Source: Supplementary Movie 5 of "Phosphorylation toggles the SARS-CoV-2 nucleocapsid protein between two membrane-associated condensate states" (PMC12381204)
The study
The authors rebuild parts of the system in vitro, without cells. Purified nucleocapsid protein (N), unmodified or phosphorylated, is mixed with viral RNA fragments to form droplets (condensates). These are brought to giant unilamellar vesicles (GUVs), which model cell membranes and carry either no viral protein or a fragment of viral protein M or Nsp3.

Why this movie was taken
It is the case of unmodified N (40 µM) with 1–1000 RNA (300 nM; first 1000 bases of the viral genome) and a GUV coated with the M fragment (residues 104–222, His- and GFP-tagged, tethered to Ni-NTA lipids). The GUV is at the centre of the field; optical tweezers hold and move condensates. Single greyscale widefield view; no colour channel is shown. Stated rate 2 frames per second; the printed clock, read as min:s, runs from 00:00 to 08:01. Scale bar 10 µm.

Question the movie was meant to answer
How, if at all, do these condensates and the M-coated membrane interact when brought into contact, and does the shape or position of either change over time?

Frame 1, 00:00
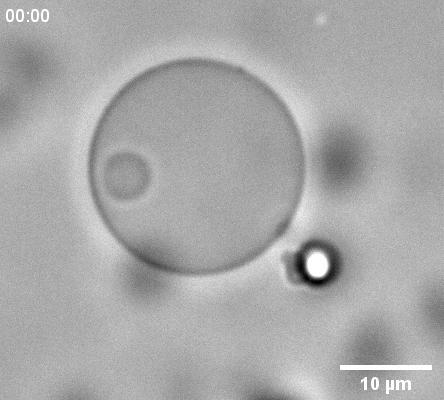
This is a stripped-down model of coronavirus assembly. N is a positively charged RNA-binding protein, and its many weak contacts with viral RNA and with other N molecules gather both into dense condensates. In infected cells, M sits in the membranes where virions bud, and its C-terminal domain faces the cytosol, where it can recruit N–RNA. Here His-tagged M(104–222), held on Ni-NTA lipids, stands in for that domain. The experiment asks whether M–N attraction is strong enough to make a condensate adhere, and whether the condensate then spreads, the membrane wraps it, or both keep their shapes. Other work finds unmodified N–RNA condensates more viscous or gel-like than phosphorylated ones, so slow or incomplete reshaping would be plausible.

For now the two partners are apart. The GUV, about 23 µm across, is almost perfectly round, so no visible force is deforming it; it encloses a smaller vesicle. The strongly refracting, roughly 5 µm body just outside is probably the condensate held by the tweezers, separated from the membrane by a narrow gap. It carries a faint lobe on its GUV-facing side, perhaps a small vesicle or lipid already stuck to it. A slightly thickened membrane patch nearby could be a small deposit. Blurred bodies around the GUV are probably other condensates out of focus.

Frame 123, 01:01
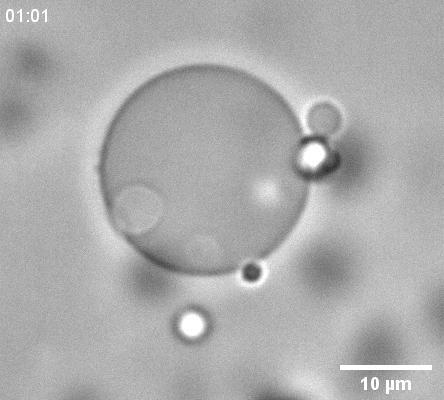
The M-coated GUV has now gained condensates: the large one touches its membrane by 00:04, and between 00:08 and 00:10 the GUV shifts by nearly a micrometre along with it. From 00:20 it sits near the same site for over 40 s. This suggests adhesion, probably by M–N binding, though the tweezers may still be holding it and uncoated membrane would be needed to rule out a less specific attraction.

Between 00:10 and 00:20 the contact shifts by about 9 µm around the rim, too fast for diffusion of a body this size, so it was probably dragged. The inner vesicle shifts the same way through a similar angle, as if the whole GUV turned with its cargo.

A small vesicle now touches the condensate, perhaps the earlier lobe. A smaller body, probably another condensate, reaches the membrane by 00:51 and stays; a third remains free.

The GUV stays round, and no wrapping or flattening is visible, but it is slowly shrinking: its diameter falls from about 23.0 to 22.4 µm in this first minute while its rim stays equally sharp, so defocus is unlikely. Water probably leaves it osmotically, which over time could slacken the membrane. The condensates' bright–dark switches reflect focus.

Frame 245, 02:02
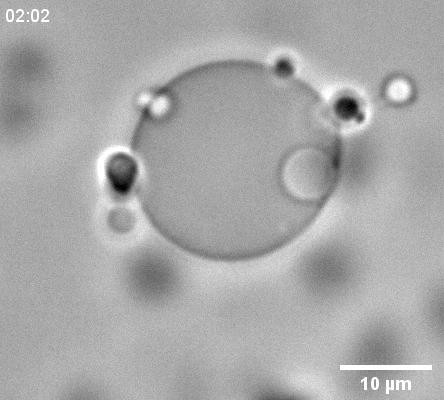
The membrane now carries several adhering condensates, and they turn with it instead of being left behind. By 01:32 another condensate, probably the free one that left focus, docks on the GUV. Between 01:32 and 01:42 the attached bodies and the inner vesicle all shift around the rim in the same direction. By 01:52 the same sequence appears roughly half a turn further on, and the GUV has moved a few micrometres.

That is too fast for diffusion, and the blurred background bodies stay put, so a trap probably pulled the cargo rather than flow carrying everything. Contacts that survive this strengthen the case for adhesion, presumably M–N binding, because a trap holding one condensate would not explain the rest.

The large condensate keeps a lobe for at least 30 s and ends teardrop-shaped, fitting two gel-like bodies that fuse slowly. The GUV looks slightly oval, with flatter stretches between contacts: perhaps traction or early adhesion-driven bending, though tilt and focus also changed. No engulfment is evident.

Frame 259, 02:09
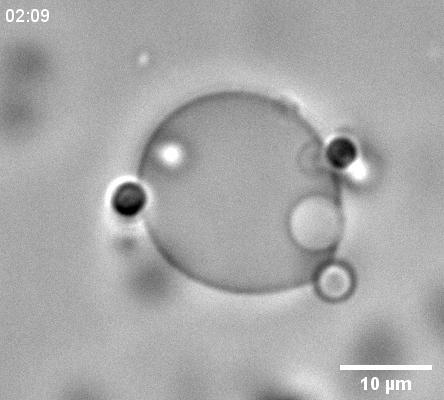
The M-coated GUV is gaining condensates, and they again move with it. The body that was free at 02:02 leaves its position by 02:03 as a bright partner appears against the condensate on that flank. It probably docked there, though a lobe coming into focus could look similar. By 02:06 a sharp, roughly 4 µm body appears touching the membrane beneath the GUV's edge. A body at the very edge of the field a second earlier is probably the same one, carried in by the tweezers because diffusion could not cover that distance.

By 02:09 the GUV has moved about 3.5 µm toward this new contact, and the membrane runs straighter into it, forming a blunt corner. Adhesion is probably transmitting the trap's pull. Condensates on the opposite side shift over the GUV's face or fade, so it is probably rolling; this is not engulfment.

The large condensate looks round from 02:08, but because this coincides with the roll, its teardrop may have turned out of view; my earlier slow-fusion reading remains unproven.

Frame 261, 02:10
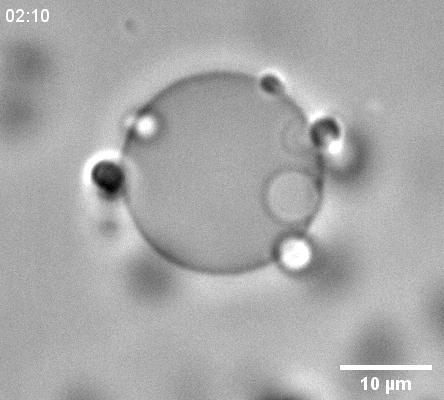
The condensates stay stuck to the M-coated GUV while it is driven back the way it came: in about a second it moves roughly 3 µm away from its recent pull, while the blurred bodies farther away stay put. The condensate at the blunt corner moves furthest, about 5 µm, ending closer to the GUV's centre, and the membrane there rounds up again. Probably the trap reversed, so membrane tension could erase a corner that was only held by pulling. The corner therefore looks like reversible traction rather than lasting adhesion-driven bending.

The other attached condensates and the inner vesicle travel along in nearly the same arrangement, so this is mostly translation with slight tilt. The thickened membrane patch from 02:09 now sharpens into a roughly 2 µm body, probably a condensate already attached, not newly docked.

The large condensate looks tapered again, supporting the view that its rounding at 02:08 was a turn out of view rather than completed fusion. The corner condensate now overlaps the rim, but tilt could explain that; engulfment isn't shown.

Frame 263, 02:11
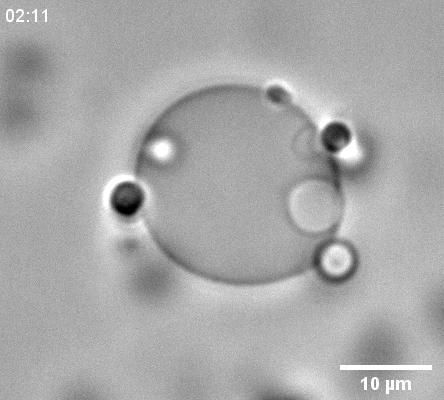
The trap has probably reversed again, pulling the M-coated GUV by the condensate at its former corner. That condensate moves furthest, about 4.4 µm in a second, while the GUV follows by roughly 2 µm and distant blurred bodies stay put. It now projects beyond the rim, so its earlier overlap reflected position or tilt and not engulfment.

The GUV also turns by about 5°: the other attached condensates shift around the rim in one direction, nearly keeping their spacing. The pulled condensate gets ahead of them, suggesting that its contact can slide, as expected if M is tethered to fluid lipids, although tilt could add to this. The bond holds without fixing one spot. The GUV becomes slightly oval, probably from traction.

The tapered condensate on the opposite flank looks round again within this second, favouring rotation or refocusing over slow fusion. Its bright neighbour now overlies the GUV's face, which doesn't show uptake.

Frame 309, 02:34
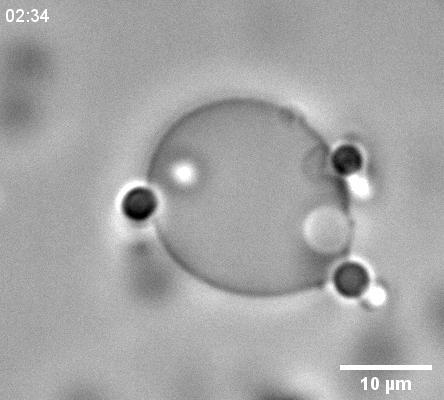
The condensate at the GUV's former corner now has a partner but does not merge with it. It sits alone at 02:11 and 02:15. By 02:18 a smaller body, about 2 µm, touches its outward-facing side, and the two remain distinct through 02:34. This is probably a second condensate, brought by the trap or caught as it drifted past, held by N–N and N–RNA contacts. A liquid pair this small would typically round up within seconds, so 16 s without visible coalescence fits a gel-like or very viscous interior. Overlap in projection or a vesicle as partner could mislead, since the pair's relative position shifts as it tilts.

The M-coated membrane keeps its cargo while the GUV drifts back and forth by a few micrometres, ending about 2 µm from its start. By 02:34 the membrane runs straighter into the corner condensate, which lies slightly farther out, so traction has probably returned. The condensate's bright-to-dark switch is defocus. The other attached condensates stay beaded, without visible spreading or engulfment.

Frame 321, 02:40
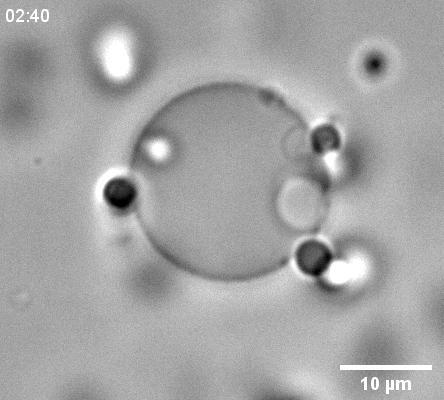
The condensate at the GUV's corner is gathering more material, as a chain and not as one growing drop. By 02:36 its partner resolves into at least two small bodies, so my earlier "pair" was probably too simple. By 02:38 a roughly 4–5 µm body lies at the end of a line of small ones, its centre 7–8 µm from the corner condensate. N–N and N–RNA contacts probably bridge the beads. Their separate outlines through 02:39 fit slow fusion of gel-like condensates, though the pale, ring-like end body could be a vesicle.

By 02:40 the end body is blurred and the chain looks shorter, more likely tilted out of focus than merged. The corner condensate has moved about 5 µm toward the GUV's former centre and the GUV about 3 µm, and the membrane rounds up: again traction easing or reversing. Every contact with the M-coated membrane holds, without visible wrapping. Free bodies, probably condensates, have also entered nearby but remain unattached.

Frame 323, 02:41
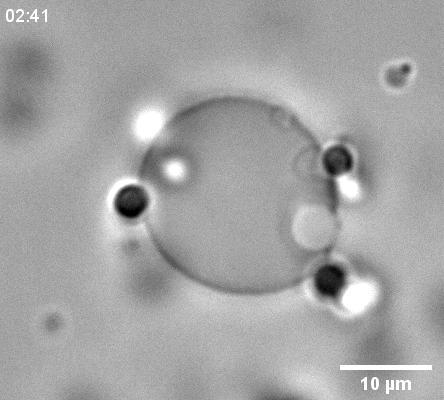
The M-coated GUV reverses direction with its cargo still attached, moving about 2 µm and turning a few degrees. The chain-bearing condensate leads by about 3 µm and again projects farther from the GUV's centre, while the membrane stretches slightly toward it, as expected if adhesion transmits a pull. All earlier contacts hold, without visible wrapping.

A free, bright body, probably another condensate, travels about 8 µm in a second and comes to overlap the rim beside the attached condensate opposite the chain. Diffusion is far too slow for this, so the trap or flow brought it. The membrane is neither dented nor drawn toward it, and this first overlap in projection does not show contact, let alone binding. An unattached body also seems to shift roughly the same way, so flow may contribute; the stationary blurred bodies could be settled on the glass, making them weaker evidence against flow than I suggested.

The chain's bright lobes now look like one, probably through tilt or defocus and not fusion.

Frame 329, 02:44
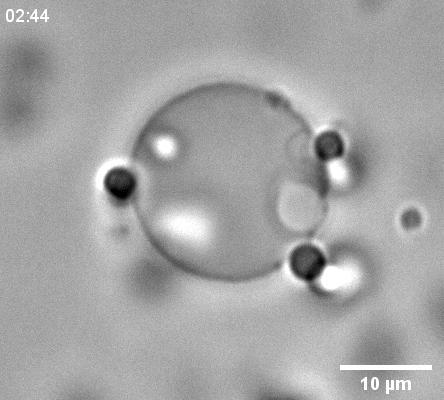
The bright free body does not visibly bind the M-coated GUV: by 02:44 it lies, blurred, over the GUV's face, so it is passing above or below the membrane or rolling along it. A second unattached body moves about 16 µm in broadly the same direction, so flow or stage movement probably carries both.

The M-coated GUV does not follow them. It shifts slightly until 02:43, then moves nearly 3 µm largely against their drift, with its condensates still attached, as expected if the trap holds the assembly through adhesion. The chain-bearing condensate retreats furthest, about 4.6 µm, and its membrane corner rounds up, repeating the reversible traction.

The chain's beads and ring-like end body reappear separately at 02:42, confirming that their merged look at 02:41 was tilt or defocus. Its length, 7–8 µm, matches 02:38, so the beads neither fused nor pulled apart measurably, fitting cohesive, slow-fusing N–RNA contacts. No wrapping is visible.

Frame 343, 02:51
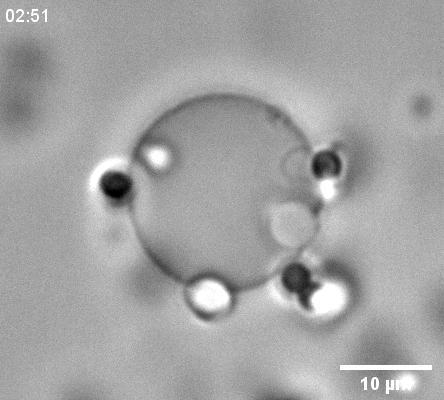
The bright body, probably a condensate, does not bind the M-coated membrane on its first pass: it crosses the GUV's rim by 02:46 and by 02:48 lies a few micrometres outside, leaving the membrane undeformed. It evidently passed above or below the vesicle. It still looks two-lobed at 02:49, well clear of the rim, so it is probably two condensates stuck together without having fused. Its compact outline a second later is more likely an end-on view than completed fusion.

From 02:49 it turns back, moving about 6 µm toward the GUV in two seconds and meeting the rim by 02:51, while the GUV shifts only about 1 µm toward it. What is probably the same small free body keeps drifting the original way, so flow alone doesn't explain the return; the trap has probably caught the condensate and presented it to the membrane. Its overlap with the rim at first contact shows neither adhesion nor wrapping.

The earlier cargo stays attached. A dark link reappears between the corner condensate and the chain's end body, about 4 µm apart, so the chain is still unfused and probably tilted.

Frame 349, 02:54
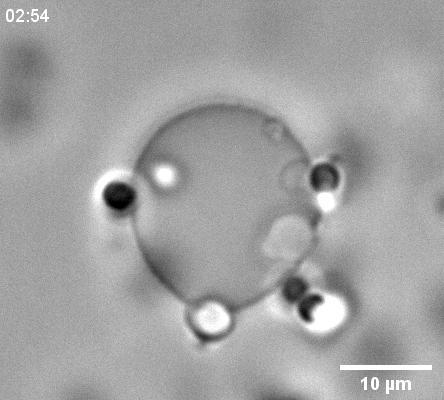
The newly presented condensate now probably adheres to the M-coated GUV, because pulling on it pulls the vesicle. It moves little until 02:53. By 02:54 it has jumped almost 2 µm outward, while the far side of the GUV follows by less than 1 µm. The vesicle lengthens slightly along that axis and the membrane runs straighter into the contact from both sides, forming a corner. Flow carrying everything would not stretch the membrane locally, so the trap's pull probably passes through M–N bonds formed within about 3 s. The dark outline around the condensate joins the rim, but defocus could produce this, so wrapping isn't shown.

A small pointed projection appears on its outer side from 02:52, perhaps another small condensate or attached lipid.

The other condensates follow by 1–1.5 µm, still attached, and the chain's beads stay distinct. The inner vesicle becomes more angular, suggesting that its membrane is slack enough to be deformed by internal flow or contact, although it may also be turning.

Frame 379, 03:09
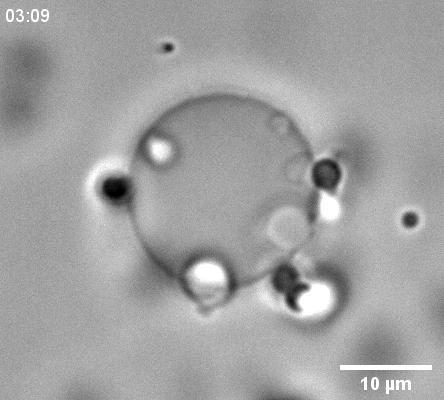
The bond between the newly presented condensate and the M-coated GUV now withstands repeated pulling. From 02:54 to 03:06 the condensate spends most of its time at the tip of a membrane corner, with its centre about 1 µm outside the vesicle's circle, but the pull is intermittent. At 03:00 and again at 03:05 it retreats with the GUV, the corner rounds up and its centre slips roughly 0.5 µm inside, before it is drawn out again. By 03:09 it has moved about 5 µm inward from its 03:06 position and the GUV over 2 µm the same way. The trap's pull probably eased or reversed and membrane tension restored the shape, as happened at the earlier corner.

The condensate now straddles the rim about as deeply as at 03:00 and 03:05. Adhesion probably seats it this far within seconds whenever the opposing pull is relaxed, and pulling undoes it, so this isn't progressive wrapping. Inward pushing or tilt would look alike. Its pointed projection still faces outward.

The inner vesicle is round by 02:56, so its angular outline was transient. The other condensates stay attached and the chain's beads distinct; newly arrived free bodies remain unattached.

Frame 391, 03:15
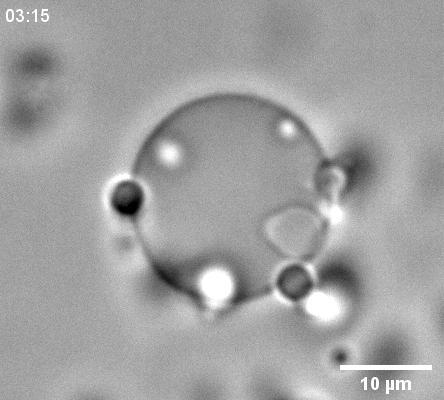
The M-coated GUV and its condensates stay almost stationary from 03:09 to 03:14. The recently presented condensate keeps straddling the rim without sinking measurably further, so its deeper seating looks like a held position and not progressive wrapping.

By 03:15 the attached bodies and the distant blurred ones change sharpness together, which points mainly to a focus shift, while the assembly moves only about 1 µm. In this plane the membrane runs straight from both sides to a point at the outward projection, with the condensate's bright centre just inside it. Either the membrane covers more of its outer face than I could see before, or the condensate sits above or below the rim; this view cannot separate partial wrapping from overlap. The projection could itself be drawn-out membrane.

The inner vesicle looks angular again, consistent with a slack membrane. The chain's intermediate bead is indistinct, but defocus explains that better than sudden fusion. Free bodies drift by without attaching.

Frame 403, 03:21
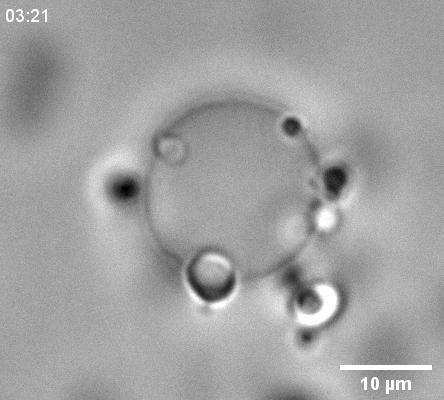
The M-coated GUV holds its cargo nearly still until 03:19; most of what follows looks like a change in focal height, because the vesicle, its condensates and the distant bodies all change sharpness together. Its outline narrows by about 2 µm within a second or two, as expected for a slice away from the equator, not sudden loss of volume. The gap beside one blurred condensate is therefore poor evidence of detachment.

This plane is informative: bodies that seemed to lie inside the GUV now meet its rim, as surface-bound condensates above or below the equator would. The recently presented condensate is sharply outlined, about 5 µm wide and centred near the rim. This strengthens the case for partial embedding by adhesion, but its dark edge could be membrane or its own interface, so wrapping remains unproven.

At 03:20 the small free body appears against the chain's outer end, but a second or so of overlap does not show capture. The chain remains beaded. The inner vesicle rounds by 03:18, so its angular shape was again transient.

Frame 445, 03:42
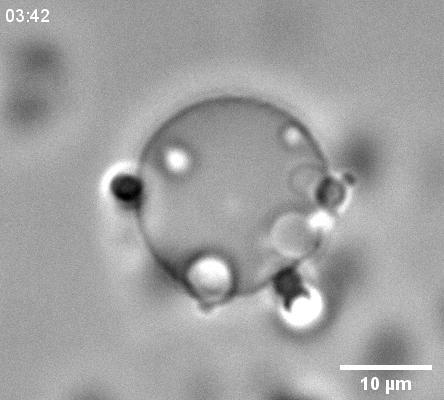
The M-coated GUV and its condensates have reached a nearly stable arrangement. From 03:21 to 03:38 they shift together by only a micrometre or so, and the recently presented condensate sinks no further. That argues against engulfment continuing during these seconds; M–N adhesion has probably balanced membrane tension, unless the trap is holding the condensate.

By 03:42 the focus has returned nearer the vesicle's equator, widening the outline again. The presented condensate barely changes position, but the wider rim now passes outside its bright centre and runs fairly straight to the pointed projection, as at 03:15. An off-equator condensate overlapping the rim would explain both views, although the persistent corner still suggests local bending; partial wrapping remains unresolved. The blurred condensate on the flank meets the membrane again, confirming that its gap was not detachment.

The small free body near the chain's end is about 3 µm away by 03:24 and then disappears, so it probably only passed. The chain still shows separate beads, fitting slow fusion.

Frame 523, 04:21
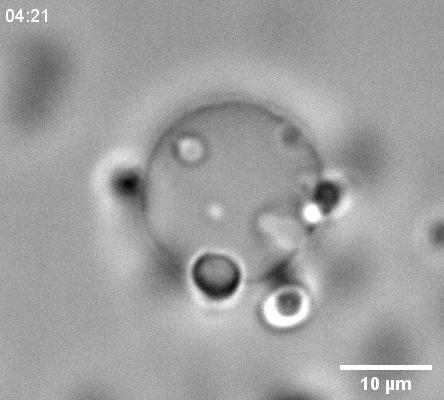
The M-coated membrane probably takes in more of the presented condensate. Until 04:00 its centre lies about 1 µm inside the circle that fits the vesicle; by 04:15–04:21 it lies about 1.8 µm inside, so most of its roughly 5 µm body is within the outline, and its outward projection fades. The GUV hardly moves, its outline stays near 21 µm and settled bodies keep their blur, so neither towing nor a focus shift explains this well, though a slight roll could contribute. Slow wrapping as more M binds N, with the vesicle's loss of volume slackening the membrane, would fit. The dark outline that closes around the condensate by 04:21 could be membrane or its own interface.

In the same seconds the presented condensate and the chain's end body draw closer, from about 11 µm apart at 03:55 to 8.5 µm. Their M-bound contacts may be sliding through the fluid membrane, or the stretch of membrane between them is being used up. The membrane tapers toward the chain, and the ring-like end body remains distinct, so fusion is still not evident.

The inner vesicle looks different almost every time from 04:02, while the GUV barely moves. Thermal fluctuation of a slack membrane therefore explains its angular shapes better than the towing-driven flow I suggested. Free bodies pass without docking.

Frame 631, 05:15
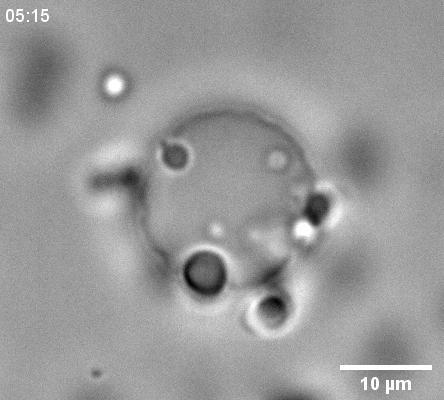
A condensate already bound to the M-coated GUV captures another, on the side opposite the chain. A blurred body drifts toward it from 04:29, lies just beyond it at 04:31, and by 04:32 the attached condensate carries an outward arm, giving a rod about 5–6 µm long. The newcomer probably stuck by N–N and N–RNA contacts, so bound condensates can recruit more material without direct M contact. The rod keeps its shape through 05:15. At least 43 s without rounding fits gel-like, slowly fusing material, although the arm is blurred.

The presented condensate's centre stays about 2 µm inside the vesicle's circle, so its inward movement has paused. Its slightly smaller, rounder outline at 05:15 comes with a general contrast change, so it shows neither uptake nor relaxation. Its distance from the chain's end body stays between 8 and 9 µm, so their approach has stopped as well. Attached bodies instead shift around the rim together by a few degrees, mainly a slight roll.

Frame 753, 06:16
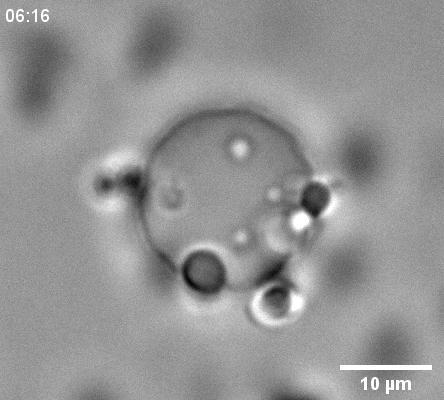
The membrane-bound assembly probably captures one more condensate, on a body already attached to it. By 05:36 a bright, roughly 1–2 µm newcomer touches the outer flank of the chain's end body and stays through 06:16. It resembles a crescent at 05:56–06:06, then a distinct bead again, so that was tilt or focus rather than fusion. The opposite arm also resolves into two beads with a narrow waist at 06:16, supporting my capture reading and slow fusion.

Three bodies seen over the GUV's face turn together by roughly 35–40° in a minute, while condensates on the rim shift only about 5°. Such concerted motion isn't independent diffusion or rolling of the whole vesicle. If the bodies are bound to M on a cap of the vesicle, fluid lipids could carry them past rim condensates held in place; if they are inside, internal flow could do it.

The presented condensate neither sinks nor spreads visibly, so its contact still looks arrested, with wrapping unresolved.

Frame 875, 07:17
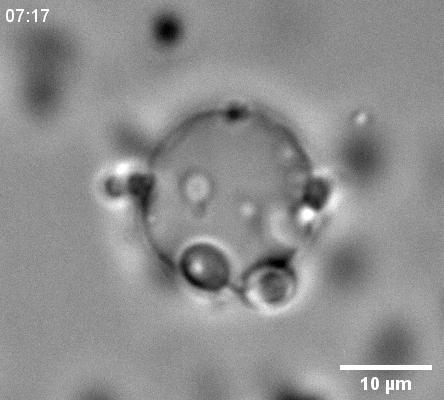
The M-coated membrane probably begins to cup the condensate at the chain's end, the clearest sign so far that adhesion can bend it. By 06:46 a dark arc is faintly visible along the inner side of that body. By 07:17 it curves around much of its vesicle-facing half, and the condensate sits roughly 1.5 µm farther in, most of that gained between 06:32 and 06:54, while the rest of the GUV barely moves. As more M binds N, adhesion energy could pay for this bending. Slack membrane would make it cheaper, and the free rim does look scalloped from about 07:05. A push from the trap, tilt or a reshaped bridging bead could look similar, and the outer side remains uncovered, so this isn't engulfment.

The presented condensate moves in by about 0.4 µm and looks slightly larger and more oval, so "arrested" may have been too firm, though focus contributes. The stretch of rim between the two pockets is now drawn into a short, taut-looking strand.

The newcomer on the end body is indistinct from 06:46: turned away, merged or lost. A small dark body lies over the face near the upper rim at 07:07 and on the rim at 07:17. If it is the same one, it is probably membrane-bound.

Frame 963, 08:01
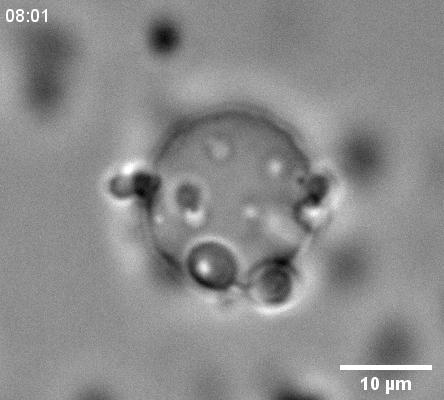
The M-coated GUV ends with its condensates attached and locally indenting its outline, probably because M–N adhesion bends the membrane while tension and the condensates' stiffness limit further change. The presented condensate shifts only about 0.8 µm, mostly along the rim toward the chain's end body, and its centre stays a little over 2 µm inside the vesicle's circle. Membrane meets it near its outer half, so most of its body lies inside the vesicle outline, which favours partial wrapping, though overlap in depth remains possible. The end body keeps a dark arc on its inner side, weaker than at 07:17, so its cup persists without deepening. From 07:46 a similar arc edges the bright partner of the condensate on the nearby flank, a body separate from the chain. It could be a third small pocket, or tilt.

The small body on the far rim leaves it between 07:39 and 07:46; a pale spot then appears over the nearby face. If they are the same, it probably slid on fluid, M-bearing lipids.

The arm is still beaded and the flank pair still distinct, although the chain's bridging body now shows only as a dark wedge. After eight minutes the condensates adhere firmly and sit in membrane pockets, with neither visible spreading nor proven full engulfment.

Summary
Purified N and viral RNA form condensates that stick to a membrane displaying M(104–222), probably through M–N binding, mimicking how M recruits genome at budding sites. The GUV starts round and bare (00:00), and a condensate touches it by 00:04. When one is pulled, the vesicle and its other cargo follow and the membrane draws into a corner; the corner rounds up when the pull eases or reverses (02:09–02:44), so adhesion transmits force while tension restores shape. A condensate brought to the rim at 02:51 resists being pulled off by 02:54. Its centre swings from about 1 µm outside the vesicle's circle under pull to 0.5 µm inside when released, then moves in further: about 1 µm inside at 03:50, 1.8 µm by 04:20 and just over 2 µm by 08:01. A second condensate, at the end of a chain, moves in about 1.5 µm between 06:16 and 07:17 and gains a dark inner arc, as though the membrane were cupping it. Attached condensates also collect others, and the clusters stay beaded for minutes, which fits viscous or gel-like material. Adhesion, membrane tension and condensate stiffness probably settle the final shape together.

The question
The movie largely answers it. Stable attachment is clear: condensates stay on through repeated towing (02:02–03:06) and to the end. Their positions change relative to the membrane, and two of them come to sit in pockets, one mostly inside the outline. The membrane bends locally, while condensates neither flatten into caps nor visibly spread. I read this as adhesion followed by stepwise partial wrapping, more likely than overlap in depth. Complete engulfment is not shown, because one widefield plane with changing focus cannot trace membrane around a condensate. In companion movies, an N condensate pressed on an uncoated GUV comes away repeatedly without deforming it, and phosphorylated-N condensates on M-coated GUVs can still be pulled off, so both M and the unmodified state of N seem to matter. In other work this same M fragment forms dense, viscous condensates with N and a shell around N–RNA condensates (PMC7820290), and particles brought to GUVs by tweezers are wrapped within seconds to minutes unless tension is high (PMC10214445).

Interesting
First, touching condensates remain separate: the chain is beaded from 02:36, and the opposite arm still shows two beads at 08:01. N–RNA contacts may make a cohesive but arrested network. I am fairly confident about the slow fusion, less so about its cause. Photobleaching recovery and trap-driven fusion, at varied RNA length, would test it.

Second, the GUV shrinks steadily, from about 23 µm to 21 µm by 02:51 and roughly 19 µm at the end. Most of the early loss happens with the rim equally sharp and before wrapping is seen, so defocus does not explain it; a GUV in the phosphorylated-N movie keeps its size for over four minutes. Osmotic water loss is likely. It would slacken the membrane, as the changing inner vesicle and late scalloped rim suggest, and so permit wrapping. But a 5 µm sphere needs only about 80 µm², far less than the membrane area missing from the outline, so the rest must be stored in folds, tubes or inner vesicles. Confidence is moderate for the shrinkage, low for where the membrane goes. Confocal stacks with lipid dye, plus controlled osmolarity, would separate these.

Third, three bodies over the vesicle face turn together by 35–40° (05:15–06:16) while rim condensates barely shift. A fluid membrane cap may rotate past condensates held in place, or internal flow may move the bodies. Confidence is moderate for the motion, low for the cause. Two-colour 3D tracking would locate them.

